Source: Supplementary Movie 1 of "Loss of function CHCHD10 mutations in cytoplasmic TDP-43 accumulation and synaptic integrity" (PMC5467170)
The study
The authors ask what the mitochondrial protein CHCHD10, mutated in some families with frontotemporal dementia and ALS, normally does. In Caenorhabditis elegans they study its closest relative, har-1, comparing the movement of N2 wild-type worms, a har-1 knockout strain and a strain expressing human TDP-43 in neurons.

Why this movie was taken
It is the N2 control (wild-type Bristol, no transgene) for the liquid movement assay. According to the methods, age-synchronized worms (3-day adults) were moved into M9 buffer at room temperature and recorded for 1 min, starting 2 min after entering the liquid; body bends and body posture were then scored by hand. Single-panel greyscale view with no fluorescent marker; the worms appear as dark, slender bodies on a lighter background. No clock or scale bar is printed, and the frame interval and playback speed are not given. The exact temperature exposure for this clip is not stated in its caption.

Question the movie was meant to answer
How do wild-type adult worms move in liquid, and what body shapes do they take?

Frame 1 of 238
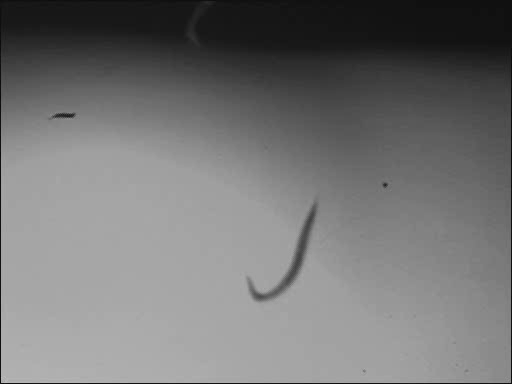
The system is an adult wild-type C. elegans, about a millimetre long, whose nerves and muscles must bend a pressurised, cuticle-bound body against liquid. From other work, 95 body-wall muscle cells lie in four longitudinal strips, two dorsal and two ventral. Cholinergic motor neurons excite muscle on one side while driving GABAergic neurons that relax the opposite side, and stretch feedback helps pass each bend along the body. In water, wild-type worms normally swim by rapid, alternating C-shaped bends, roughly one to two cycles per second, with a longer wavelength than in crawling. Sustaining this demands ATP from muscle and neuronal mitochondria, so losing a mitochondrial protein such as HAR-1 could plausibly slow or distort it; this N2 animal sets the baseline for bend rate and posture.

The worm is now held in a J: one end is tightly hooked, the mid-body curves more gently the same way, and the other end is almost straight. Muscle on the concave side is therefore probably shortened, most strongly near the hook, with the opposite side stretched. This fits one phase of a swimming bend, but a single frame cannot separate that from a held posture. Both ends taper, so I cannot yet assign head and tail, or dorsal and ventral.

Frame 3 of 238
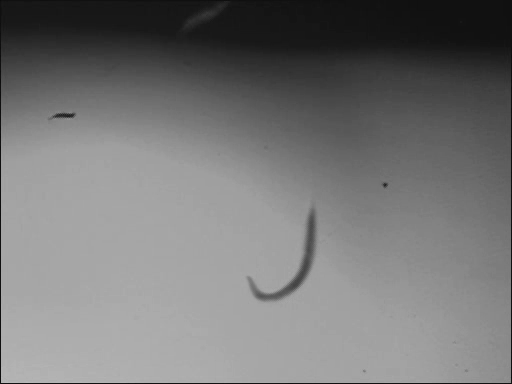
The worm is actively bending rather than holding a pose: the J is turning into a rounder U. The tight hook opens slightly while the middle of the body curves more, and the straighter arm swings toward the concave side. Curvature is therefore spreading from the hooked end along the body, as expected if concave-side muscle is being recruited in sequence, probably through motor neurons and stretch feedback, though neither is visible.

In forward swimming, bends are known to travel from head to tail (PMC8560089), so the hooked end is probably the head. Body outline does not settle it: both ends taper and the hooked end is at least as slender, while a reversal would send the wave the other way. The opposite side has not yet taken over, so no full cycle has been shown.

A pale form in the shadowed rim opens from a C to nearly straight, on a different phase from this worm. It is probably a second swimmer, though a reflection is possible.

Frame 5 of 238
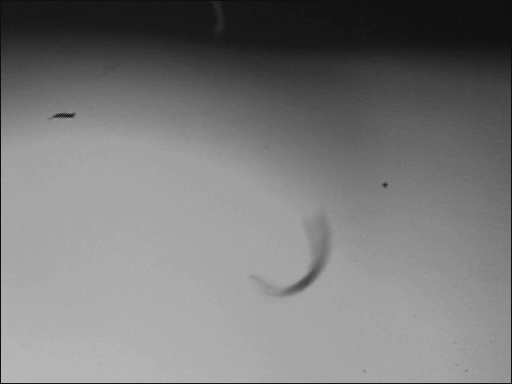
The worm is probably leaving its deepest C-bend and starting to unbend. The arm opposite the hook first swings further toward the concave side, rounding the body. Then both ends smear while the mid-body stays sharp, so the ends are sweeping fast around a slower, still-curved middle. One edge of the arm's smear matches its preceding inward position and the other lies outside it, and the hook is flatter, both suggesting opening, though blur alone cannot give direction.

Underneath, concave-side muscle near the ends is probably relaxing as the opposite side is recruited, helped by elastic recoil of the cuticle. The motor-neuron switch is inferred, and no opposite bend is visible yet.

Because both ends now appear to open together, my earlier choice of the hooked end as the head is less secure; that end is also slender enough to be a tail.

The pale form keeps reorienting with its own curvature, which favours a second swimmer.

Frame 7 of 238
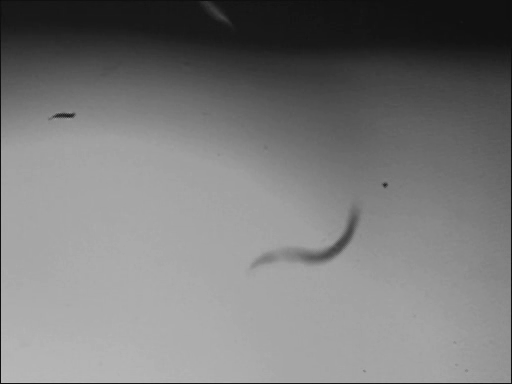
The worm has begun its first visible opposite bend, and it starts at the formerly hooked end. That end straightens, then curls the other way, while the middle and far arm keep the old curvature, giving a shallow S. Muscle on the formerly stretched side is probably now shortening near the hooked end while its opponent relaxes. The handover is therefore local, not whole-body, as expected if cross-inhibition switches sides segment by segment and stretch feedback carries the change along.

The old bend now sits nearer the far end, so the wave appears to travel away from the hooked end. This restores my first choice of that end as the probable head, assuming forward swimming. The far arm swings outward but remains curved, so "both ends opening together" in my last note was too simple: much of its motion is probably the body rotating against the water.

The S shape looks like a transition between C-bends, but the opposite C is not yet complete.

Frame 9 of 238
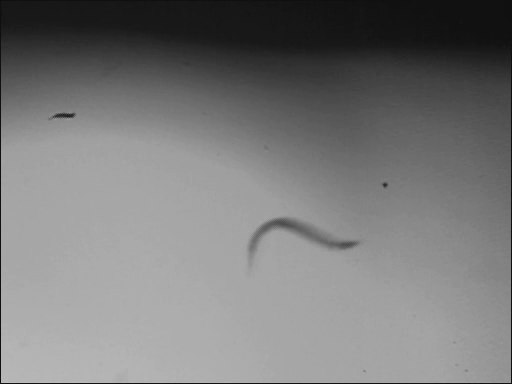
The worm is carrying its opposite bend down the body, and the handover between the two sides is nearly complete. The new curve first deepens at the formerly hooked end, then its peak moves toward mid-body. The old bend is pushed to the far end and shrinks until only a slight upturn remains near the tip. Muscle on the newly concave side is therefore probably shortening in progressively later segments while the opposing muscle relaxes, consistent with inhibition between sides and stretch feedback relaying the bend.

The mid-body moves toward the outside of the new bend as the far end sweeps the other way. At this scale drag dominates, so sideways forces should nearly balance, making such a counter-swing expected.

The travel direction supports the hooked end as the head if this is forward swimming. Backward swimming remains possible, because it would send bends from the tail in the same orderly way and that end tapers finely. The opposite C is not yet whole-body.

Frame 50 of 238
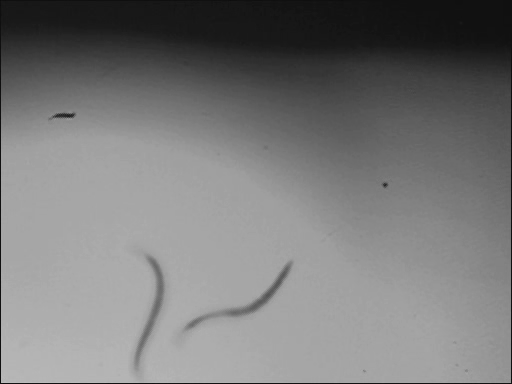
Wild-type swimming is sustained and rhythmic: the worm still alternates full bends to both sides, completing the reversal that my early notes had not yet seen. The first cycle takes about eight frames and later ones about seven, which cannot be converted to hertz without the frame interval. A bend starts at the leading end, reaches the rear about two frames later and fades at the opposite tip while the reverse bend is already forming, so posture alternates between broad C and shallow S.

The same animal has moved about half a body length toward its bend-starting end. An undulating body is pushed against its own wave whether it swims forward or backward, so this shows effective propulsion but does not by itself identify the head. Wild-type worms in liquid are known to swim forward far more than backward (PMC7986531), and this direction has persisted for about seven cycles, so the leading end is probably the head.

A second adult has come in from below, also advancing toward the end where its bends begin. It has a similar period and depth, so the pattern is not one animal's quirk. Steady repetition implies that motor circuit and muscle, and probably their ATP supply, are keeping up. The first worm's bends trail its neighbour's by only about one frame, possibly by chance.

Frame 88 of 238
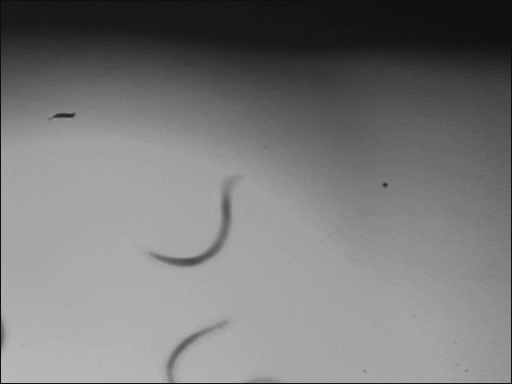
Wild-type swimming has persisted without visible fatigue, but the two swimmers have passed each other: the upper worm is now the adult that came in from below, and the first worm is the one leaving. The upper worm still makes deep bends to both sides in seven to eight frames per cycle, close to its earlier pace. Its leading end hooks one way, flips within about one frame, then hooks the other way while the earlier bend is still passing rearward, so broad C shapes again alternate with open S shapes and neither worm coils or stiffens. Muscle near the leading end is probably switching sides first, with later segments following through motor-circuit and stretch coupling.

Over one cycle this worm advances roughly a tenth of its length toward the end where bends begin, and the slow gain fits drag-dominated swimming. The first worm swims out of view the opposite way, bends passing toward its trailing end.

Around frame 62 the first worm's leading tip met or overlapped the other's trailing tip. Neither reversed, though they may have crossed at different depths. Their bends stayed within about a quarter-cycle of each other through that passage. Similar periods could do this by chance, and coupling is not excluded; by frame 88 the leaving worm's front is out of view, so their phases can no longer be compared.

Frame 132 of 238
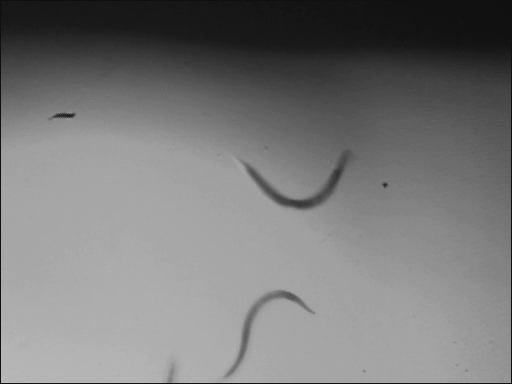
The swimming motor programme is unchanged in the upper worm: it still makes full-depth bends to both sides in about seven to eight frames. Bends keep starting at the same leading end and fading at the other, with broad C shapes linked by shallow S shapes. Since frame 88 this same animal has advanced about three-quarters of a body length, roughly an eighth per cycle, and its heading has begun to swing, by about 35-45°. Muscle shortening is therefore still converting into a slow forward gain, which suggests its energy supply is keeping up.

Another adult is entering from below toward its own bend-starting end, with a cycle of about six to seven frames. That end hooks, then reverses within about one frame, while the rear stays flatter, probably because the motor circuit near that end switches first. The end tapers finely and travel follows the wave in either direction, so it is probably the head but sustained backward swimming is not excluded. The two worms now bend to opposite sides, as expected of separate rhythm generators, though one cycle cannot exclude coupling through the fluid.

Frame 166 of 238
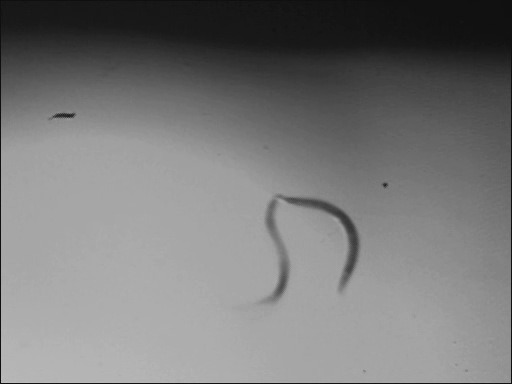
The wild-type motor programme keeps its rhythm while steering. The upper worm still alternates deep bends to both sides in seven to eight frames. Each starts at the leading end and fades at the other, so side-to-side switching and tailward relay look intact.

Its heading has turned by a further 55-60°, continuing the turn it had begun, and it has gained nearly half a body length without any coil. The lower worm has also turned, by about 45° in the opposite sense, so a common swirl in the fluid is a poor explanation. A slight bias in dorsal versus ventral contraction probably steers each worm, though local flow could contribute.

The lower worm cycles in about seven frames and has advanced about half a body length toward its bend-starting end. The two swimmers' phase relation drifted through opposition and then held at roughly a third of a cycle for about three cycles as they came close. Their periods were similar during this time, so the hold could be chance or a weak mechanical coupling; the movie cannot separate these.

The lower worm's leading tip now meets or overlaps the other's trailing tip. Head touch can trigger reversal in C. elegans, but no avoidance is visible yet, and the worms may lie at different depths.

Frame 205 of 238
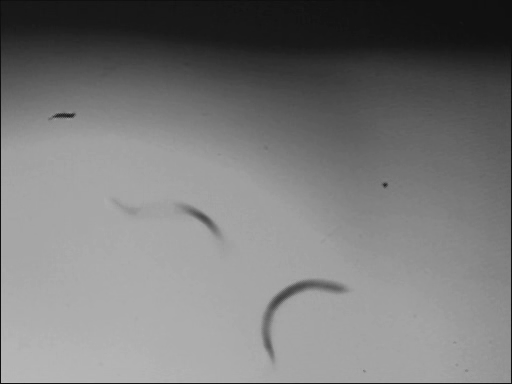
Both animals have passed through their near-contact and are still swimming normally, now roughly a body length apart. The darker and paler worms keep their identities. The paler one, which approached from below, has gained about two-thirds of a body length, still led by the end where its bends begin. The bend direction never switches, so a head touch evidently triggered no sustained reversal, though the worms may have crossed at different depths.

The darker worm has advanced about as far. Both keep curving away from each other, each turning by a further 75-80° in opposite senses, without a coil. Each completes deep bends to both sides, the paler in six to seven frames and the darker in seven to eight, so neither shows slowing. Local handover between opposing muscles, passing tailward, probably remains intact, with energy supply keeping pace. The paler worm's faint anterior probably reflects fast sweeping or depth, not a limp segment.

The worms now swing nearly in step without touching. The paler worm's slightly faster rhythm has been catching up cycle by cycle, so this is probably a passing alignment of independent rhythms, though weak fluid coupling remains possible.

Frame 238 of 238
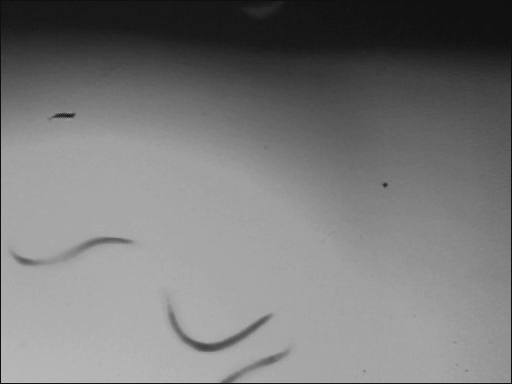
The wild-type swimmers keep the same forward motor programme to the end of the clip, with no visible fatigue. In both fully visible worms, each bend starts at the leading end, which flips within about a frame, then passes to the trailing tip, over a cycle of six to seven frames in the paler worm and seven to eight in the darker. Opposing muscles are thus probably still switching side by side down the body. Since frame 205 the paler worm has advanced roughly three-quarters of a body length and the darker a little over half.

The near-synchrony at frame 205 was temporary: the faster, paler worm drew ahead, the two were bending to opposite sides near frame 222, and they are now roughly a quarter to a third of a cycle apart. This steady drift, at more than half a body length's distance, is what independent rhythms with different periods would give.

A third adult reaches in from below, and its tip meets or overlaps the darker worm's rear for several frames. Neither visibly reverses, and the darker worm's bends keep their direction; true touch is unproven because depth is unknown.

The N2 baseline is therefore regular, two-sided C-bends linked by shallow S shapes, without sustained coiling. ATP supply is probably adequate, though this movie does not measure it or test HAR-1.

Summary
Wild-type worms swim by alternately shortening opposite body-wall muscles. From other work, cholinergic excitation, GABAergic cross-inhibition and stretch feedback pass each bend along the body (PMC8560089). Here the first worm begins as a J (frame 1), rounds into a U (frame 3), then starts the opposite bend at one end while the old bend persists behind it (frames 7–9). By frame 50 full bends to both sides repeat, broad C shapes alternating with shallow S shapes, and this continues to frame 238. The first cycle takes about eight frames; afterwards the three tracked worms average about 7.0, 7.4 and 6.6 frames per cycle, with the rear bending one to two frames after the front. The first worm leaves after frame 88; the second, which entered from below, is the darker swimmer followed to the end, and a third, paler one joins it. Each advances about a tenth of its length per cycle toward the end where bends begin. That end is probably the head, because wild-type worms swim mostly forward; the travel direction alone cannot show it. Tip overlaps near frames 62, 166 and 232–235 bring no visible reversal. Muscle energy supply probably kept pace, but was not measured.

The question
The movie answers the question of body shape clearly, and that of movement partly. Adult N2 worms swim with regular, two-sided bends that start at the leading end and fade at the trailing tip. Frames 1 and 132 show the J and C shapes, and frames 7, 50 and 238 the S transition. No wholly visible worm closes into a loop in any of the 238 frames, whereas loops recur in the companion har-1 knockout clip (for example its frames 20 and 200). Bend frequency cannot be given in hertz without a frame interval. If 238 frames spanned the full minute, the rate would be about 0.5–0.6 hertz, below published wild-type values (about 2 cycles per second, PMC2729753), so the clip may be an excerpt or sped up. Few animals appear, and one clip of each strain cannot establish what HAR-1 does.

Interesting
First, neighbours' phase changes. The first pair stays within about a quarter-cycle while passing (frames 45–75). The second pair drifts through opposition, holds at about a third of a cycle while close (frames 147–170), aligns near 203, is opposite again near 222 and is a quarter to a third of a cycle apart at the end. The late drift fits independent rhythms, about 6.4 against 7.3 frames per cycle; the two steady spells at close range could be chance or weak coupling. Confidence is moderate for the drift and low for coupling. Tracking pairs at controlled distances, with and without contact, would test it; in other work, crowded worms are reported to synchronise through physical hindrance.

Second, tips meet or overlap without visible reversal (frames 62, 166 and 232–235). Swimming may dampen the response to head touch, or the worms may simply lie at different depths. Confidence is low. Imaging from the side, or delivering calibrated head touch to swimming and crawling worms and to touch-defective mec-4 mutants, would separate these.

Third, worms steer without breaking rhythm. The darker worm turns by more than 200° between frames 110 and 234, while the paler one turns about 150° the opposite way from frame 132. Opposite turning argues against one shared swirl, so a small dorsal–ventral bias in each worm probably steers it. Confidence is low to moderate. Curvature tracking with drifting beads, plus muscle calcium imaging, would test it.

